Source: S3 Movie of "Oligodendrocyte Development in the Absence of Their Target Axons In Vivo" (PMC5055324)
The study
The authors film oligodendrocyte-lineage cells in the spinal cord of living, anaesthetised zebrafish larvae. They use kbp (kinesin-binding protein) mutants, in which reticulospinal axons, normally the first myelinated there, do not grow to full length, and ask which steps of oligodendrocyte development depend on these axons.

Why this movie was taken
It is part of overnight confocal time-lapses, begun at about 60 hours post-fertilization, used to follow the behaviour of individual cells. Two examples are shown side by side, both labelled kbp (homozygous kbp st23 mutants). Green: olig2:EGFP, cytoplasmic, in a ventral band of motor neurons and pMN precursors and in oligodendrocyte precursors. Magenta: sox10:mRFP, membrane-tethered, showing cell bodies, processes and myelin sheaths of oligodendrocyte-lineage cells; in the cord only precursors carry both colours. Lateral views, anterior left, dorsal up; maximum-intensity projections. Yellow circles in the first frame mark the areas to watch. Stacks were taken every 14 min; the printed clock ends at 616 min. No scale bar visible. Probably posterior cord, but the caption does not say.

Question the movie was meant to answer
What happens over time to the oligodendrocyte-lineage cells in the circled areas, in their shape, processes and two fluorescent signals?

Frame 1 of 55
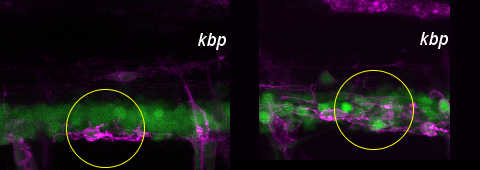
Oligodendrocyte precursors (OPCs) arise from the ventral pMN domain, migrate, divide and explore axons with motile processes, then either die or differentiate into oligodendrocytes that wrap axons in myelin. In kbp mutants most of the earliest myelination targets, the reticulospinal axons, are missing where they fail to reach. The experiment asks whether precursors still migrate, multiply, survive and differentiate without them.

The lineage is already established in both examples. olig2:EGFP fills the ventral band of motor neurons and pMN precursors, and sox10:mRFP outlines glial membranes along and within it. In the first example, the circled cell lies at the ventral margin of the cord with strongly mRFP-labelled, short, tangled processes. A longer recording of the same field (the study's S2 movie) shows an EGFP-positive soma inside its mRFP rim, so it is a lineage cell with precursor labelling. The same recording shows that the fainter dorsal cell climbed out of the band during the preceding two hours, so migration has begun. The mRFP structures below the cord are probably glia on motor roots. In the second example, rounded EGFP-bright somata sit within a mesh of mRFP membranes, and one EGFP-positive soma already lies just dorsal to the band. Compact mRFP-bright patches there could be overlapping processes, young sheaths or debris. One frame cannot show any cell's fate.

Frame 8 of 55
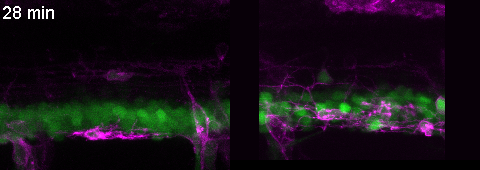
The oligodendrocyte-lineage cells are remodelling their processes within single 14 min intervals while their somata stay nearly in place, so the membrane is far more dynamic than the cell body. In the first example, the circled ventral cell raises several short branches toward the EGFP band by 14 min, then lies flatter along the cord's ventral margin by 28 min. This probably reflects actin-driven extension and retraction as the cell samples nearby axons; no stable sheath is evident.

In the second example, fine branched processes reach dorsally out of the band, and a looped process over an EGFP-positive cell posterior to the circled area is gone by 14 min. Within the circled area, mRFP gathers into more numerous bright beads by 28 min. That could be early membrane fragmentation in a dying cell, or process tips bunching together; the neighbouring EGFP-bright somata remain intact, so death is not established.

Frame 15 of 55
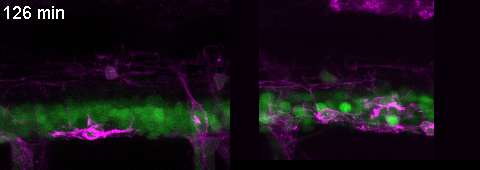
Over these 98 min the lineage cells keep restructuring their processes without assembling a recognisable sheath, and one precursor makes a quick step. In the first example, the circled cell draws its tangled membrane into a few thicker arms running along the ventral margin, and a short dorsal branch stands out by 126 min. The fainter dorsal cell rounds its elongated soma while extending several fine longitudinal processes both ways, probably along axon tracts, so some substrate for exploration remains in this mutant.

In the second example, the mRFP beads in the circled area merge from about 56 min into thicker, connected branches. This weakens my earlier suggestion of membrane fragmentation, although clumping of a dying cell's membrane is still possible. Just below, an EGFP-bright cell keeps a tapered shape until 98 min, then by 112 min has moved posteriorly by about one soma diameter relative to its neighbours and become compact and nearly spherical, holding that position and shape at 126 min. Moving and rounding together suggests that it pulled its soma along a process, then paused; no daughter cells or fragments are visible.

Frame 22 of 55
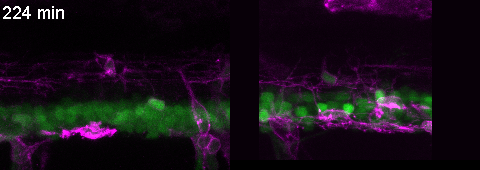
Precursors are moving their cell bodies out of the ventral band. In the second example, the EGFP-bright cell beneath the circled membranes holds its new place until 168 min while a taper grows from it dorsally. By 182 min it is irregular and partway dorsal, and from 196 min it sits elongated beside the mRFP-bright cell. With no daughters or fragments seen, its earlier rounding looks like a pause within migration.

In the first example, an EGFP-positive cell that shows a thin dorsal process from about 140 min shifts to the band's upper edge by 210–224 min, as a precursor leaving the pMN region would. So the start of dorsal movement probably does not require the full set of reticulospinal axons.

The circled ventral cell keeps much of its longitudinal span, but its mRFP-bright area about doubles between 28 and 196 min, hiding the soma outline; by 224 min it is dense and ragged with shorter arms. Membrane addition on the way to differentiation, sheath formation or early death all remain possible. On a motor root, one rounded cell at 210 min becomes two adjoining profiles at 224 min, probably a dividing peripheral glial cell; glia from olig2-expressing cells of the cord are known to divide on these roots (PMC4181976).

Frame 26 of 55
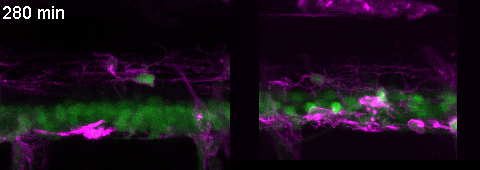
A precursor leaves the pMN band in the first example, reaching out well before it moves. Its dorsal process thickens at 238 min, and by 252 min the EGFP-positive soma is stretched dorsally outside the band. It stays there through 266 min, then by 280 min lies lengthwise among the dorsal mRFP processes beside the resident cell. This suggests a leading process that anchors before actomyosin pulls the soma along. Migration into the dorsal tracts thus proceeds in this mutant.

In the second example, the EGFP-bright neighbour of the circled mRFP-bright cell shuttles along it: its soma lies about one diameter farther posterior at 252 min, is back at 266 min and posterior again at 280 min, while surrounding somata hold still. A dimmer EGFP profile occupies its old place at 252 min, either cytoplasm left in a trailing process or a second cell. The mRFP-bright cell loses its smooth, domed soma outline, and rounded mRFP beads separate ventrally from 252 min. Fragmentation of a dying cell, which I had downgraded, now looks more likely, though shed membrane is possible.

The first example's circled cell consolidates into tapered longitudinal arms by 252 min, which persist; a sheath remains unproven, but ongoing disintegration looks less likely.

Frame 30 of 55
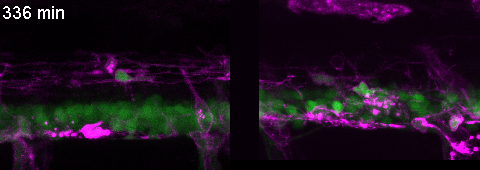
Two heavily mRFP-labelled cells are now fragmenting. In the first example, the circled ventral cell keeps its tapered arms to 308 min, shortens its dorsal branch and swells centrally by 322 min, and by 336 min is a rounded mass beside a row of beads where the anterior arm had been. This reverses my last reading that disintegration was less likely: abrupt beading suggests cell death, though no death marker confirms it. In the second example, the mRFP-bright cell's body breaks into rounded lobes by 294 min and into scattered pieces from 308 min. Its EGFP-bright neighbour returns to its anterior perch by 294 min, stretches dorsally at 308 min, then becomes angular and short-branched. Loss is therefore cell-specific rather than general tissue damage.

The first example's migrated precursor survives too, elongating at 294 min, then drawing its soma anteriorly to the resident dorsal cell and trailing a process behind it.

Posteriorly in the second example, a ventral mRFP-rimmed cell has a process running toward and down a motor root. It was already there when that region came into view at about 252 min, so its start was not recorded. The beaded mRFP mass on the root enters view the same way, so its onset is unknown too.

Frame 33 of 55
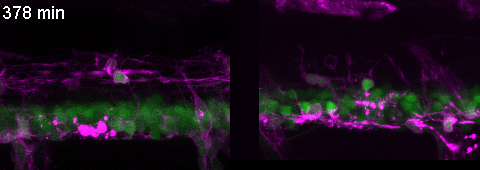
The circled ventral cell in the first example is completing its breakdown. Its rounded mass turns lumpy by 350 min, buds round pieces by 364 min and is a cluster of spheres by 378 min, while smaller mRFP beads spread dorsally and anteriorly into the EGFP band. This supports death, probably by apoptosis, over about an hour; carriage of debris by unlabelled phagocytes is possible.

In the second example, the EGFP-bright neighbour rounds up and clears the band's dorsal edge by 350 min, carrying an mRFP rim as precursors do. By 378 min its EGFP is about a quarter dimmer than at 364 min and its bright profile smaller, while a reference soma in the band holds its signal, so this cell may be failing or sinking out of focus. The fragments below it persist, with no clear fall in number.

In the first example, straight mRFP segments that were faint dashes beside the resident dorsal cell at 308–336 min lengthen and brighten. They could be nascent sheaths on remaining axons, or bundled processes. Posteriorly in the second example, the motor-root process persists for far longer than the brief sampling by OPC processes reported at exit points (PMC4181976), while the beaded mass below it shrinks and separates.

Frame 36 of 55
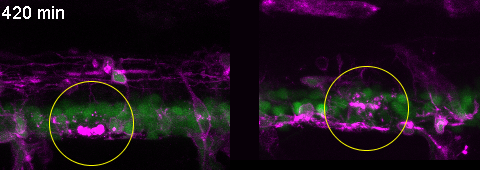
The EGFP-bright precursor in the second example fades away. Still a triangular, mRFP-rimmed soma at 392 min, it is dimmer and about a third smaller by 406 min, and has no recognisable EGFP-filled soma by 420 min, while a reference soma nearby keeps its signal. Loss of cytoplasmic EGFP with shrinkage over less than an hour fits late apoptosis or lysis. Little fresh mRFP debris appears where it sat, however, so movement out of the imaged depth is a serious alternative. The fine curved process touching its dorsal side remains after the soma has gone, so it may belong to another cell. Either way, the precursor did not settle where it had moved.

In the first example, the dead cell's spheres pack into a smaller, flatter remnant, while fine beads remain scattered in the band. One bead overlaps a faintly mRFP-outlined neighbour, perhaps engulfed debris. The migrated precursor stays intact, but the resident dorsal cell loses its fine dorsal branches and draws into rounded mRFP patches by 420 min: retraction or early blebbing.

Posteriorly, the motor-root process thins and the debris below it dwindles.

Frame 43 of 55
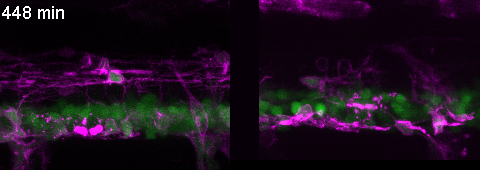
Dead cells' remains persist in both circled areas while their neighbours go on exploring. Only 28 min of biology pass here, because the movie holds at 420 min with both circles redrawn around the debris, which suggests these losses are what the authors are marking. In the first example, the dead cell's spheres separate into two large masses by 448 min, with small mRFP beads still scattered anteriorly in the band. Remnants lasting over an hour are not unusual: in other work, one microglial cell takes about four hours to clear an ablated spinal neuron (PMC4553390). No phagocyte is labelled here.

The resident dorsal cell's rounded patches become a more upright, branched shape by 448 min, which weakens my suggestion of blebbing. Fine processes reach from the dorsal tract toward the band, and the migrated precursor remains intact.

In the second example, no EGFP-filled soma reappears among the beads, so the precursor's loss is lasting, whether by death or by leaving the imaged depth. Fine branches spread dorsally above them by 448 min, probably from a surviving neighbour sampling the vacated area, though their soma of origin is unclear.

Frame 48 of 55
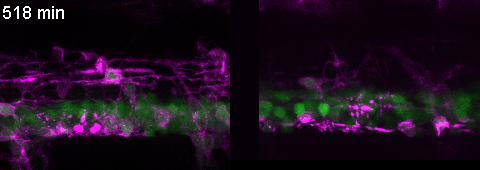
The dead cells' remains persist while surviving precursors keep exploring and a new one sets out. In the first example, the two mRFP masses hold through 490 min and are somewhat smaller and farther apart by 518 min, consistent with gradual clearance. Above them, an EGFP-positive soma stands just clear of the band by 518 min, probably another precursor leaving. The migrated precursor elongates along the tract at 462–476 min, then becomes compact again beside the resident cell. Thick, straight mRFP segments persist there, strengthening the case for nascent sheaths. More dorsally, mRFP begins to rim one side of a faint round cell body.

In the second example, the dorsal branches now appear to arise from the EGFP-positive soma that has sat just above the band since the first frame and is clearly mRFP-rimmed. They form and lose soma-sized loops, perhaps around unlabelled cell bodies. A separate, steady mRFP ring, visible for hours, is more likely a weakly labelled neuron; similar EGFP-negative round cells occur in the wild-type recording.

Beneath, a domed mRFP cell flattens and shrinks to a bright patch, losing about a third of its signal between 490 and 504 min while nearby debris keeps its own. This could be another death, but the motor-root process fades together with it, so a depth shift may contribute.

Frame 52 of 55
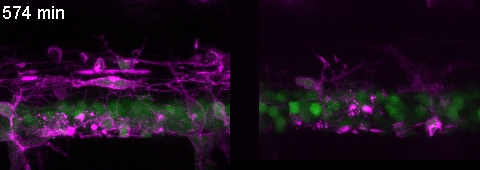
A second precursor in the first example completes its move out of the pMN band, confirming that dorsal migration continues in this mutant. The EGFP-positive soma at the band's edge raises a dorsal process by 532 min, climbs into the tract by 560 min with fine branches radiating from it, and lies dorsal to the thick mRFP segment by 574 min. The earlier migrant stays compact until 560 min, then is spindle-shaped along the tract by 574 min, probably aligning with remaining axons. The straight mRFP segment keeps both ends nearly in place, as a stable sheath would. Dorsal to it, mRFP now forms soma-sized crescents, one capping a faint round cell body. These may be membrane wrapping neuronal somata, which is known to increase in these mutants where oligodendrocytes exceed axons (PMC5912901).

The dead cell's remains are being broken down further: the posterior mass splits by 546 min, and fewer large spheres remain by 574 min. At the anterior motor root, a peripheral glial process branches along the cord's underside.

In the second example, the surviving precursor's loops open into branched tips and a process descends from it into the band, while its soma barely moves. The debris beneath persists, and the ventral mRFP strand fragments further; death or a depth shift remains possible.

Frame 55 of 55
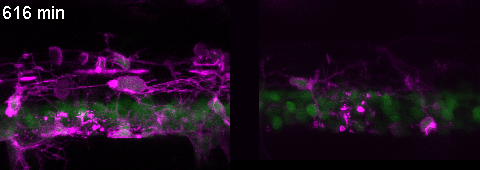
The earlier migrant in the first example abruptly rounds up. It stays spindle-shaped along the tract to 602 min, but by 616 min its soma is broad and ovoid with an mRFP-dense anterior cap, while thin processes remain. Premitotic rounding is plausible: in the study's wild-type recording, a tract precursor rounds with mRFP-bright poles, keeps thin processes and is two cells 28 min later. Early death is possible too, and the movie ends before either outcome. The second migrant keeps its place dorsal to the straight mRFP segments, whose persistence still suits nascent sheaths, and the dorsal crescents persist with them. At the anterior edge, another EGFP-positive, mRFP-rimmed cell shifts dorsally along its thick process by 616 min.

The dead cell's spheres rearrange into smaller, irregular pieces by 616 min. Beside them, an mRFP-rimmed cell sinks to the cord's ventral margin and flattens by 602 min, perhaps displaced or spreading.

In the second example, the surviving precursor keeps its ventral process near the debris while its dorsal tips shrink; both markers dim here, so depth may contribute. Debris persists in both examples, so clearance is incomplete. Overall, individual lineage cells died in the circled areas while other precursors migrated and explored, but these examples alone cannot attribute death to missing axons.

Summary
Precursors from the ventral pMN domain explore with motile processes, move dorsally toward axon tracts, and then differentiate or die. From the start, lineage cells in both examples remodelled their processes within 14 min intervals. In the first example, one precursor extended a thin dorsal process from about 140 min and left the EGFP band between about 224 and 280 min; a second left between about 504 and 574 min. Dorsal migration therefore does not require the full set of reticulospinal axons. Straight mRFP segments in the dorsal tract, faint at 308 min and strong by 364 min, kept their position to the end and are probably nascent sheaths on remaining axons.

Other cells were lost. The ventral cell in the first example gained mRFP-labelled membrane, beaded at 322–336 min and was a cluster of spheres by 378 min. In the second example, an mRFP-bright cell fragmented from about 294 min. Its EGFP-bright neighbour shuttled along it and moved dorsally, then dimmed and shrank from about 378 min and was gone by 420 min, by death or by leaving the imaged depth. Debris was still present at 616 min. The first migrant had just rounded up; the study's longer recording of this field shows it still a single cell 28 min later.

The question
The circled cells first extended and rearranged processes and accumulated mRFP-bright membrane, then rounded and fragmented into mRFP-labelled pieces, which is most consistent with death. The movie answers this partly. Membrane breakdown is clear in the first example (frames 30 and 33), and its remains are followed in frames 43 and 55. In the second, frames 27–30 show fragmentation and frames 33–36 the fading of a cytoplasmic EGFP-filled soma, but crowding, projection and depth shifts leave cell identities less certain. The longer recording shows EGFP in the first example's circled cell before the death; its later EGFP cannot be separated from the band. Without a death marker, labelled axons or matched death counts in wild type, neither apoptosis nor a cause in missing axons is shown.

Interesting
First, soma-sized mRFP crescents formed dorsally in the first example from about 504–560 min, one capping a faint round cell body, while straight sheath-like segments persisted beside them. kbp (kif1bp) mutants are known to myelinate neuronal cell bodies, and added Mauthner axons rescue this in the anterior cord (PMC5912901), so these may be early wraps. The changing loops in the second example may be related, but its steady ring is probably a labelled neuron. Confidence is moderate; a neuronal membrane reporter and wild-type siblings would test it.

Second, the first example's dead cell left debris for at least four hours, while spheres merged, split and spread. That is not clearly slow: one microglial cell took about 250 min on average to clear an ablated zebrafish spinal neuron (PMC4553390). I am confident of the persistence but not of the mechanism; imaging a microglial reporter with an acidification sensor, and depleting microglia, would test it.

Third, death struck single cells while nearby precursors migrated or explored, and the first example's dying cell about doubled its mRFP-bright area over the hours before collapse. Cells beginning to differentiate without securing axons may be the vulnerable ones; loss of many premyelinating oligodendrocytes is also part of normal development (PMC8335399). Confidence is moderate for selectivity, low for the cause; axon, differentiation and caspase reporters, with mutant and wild-type death rates, would test it.

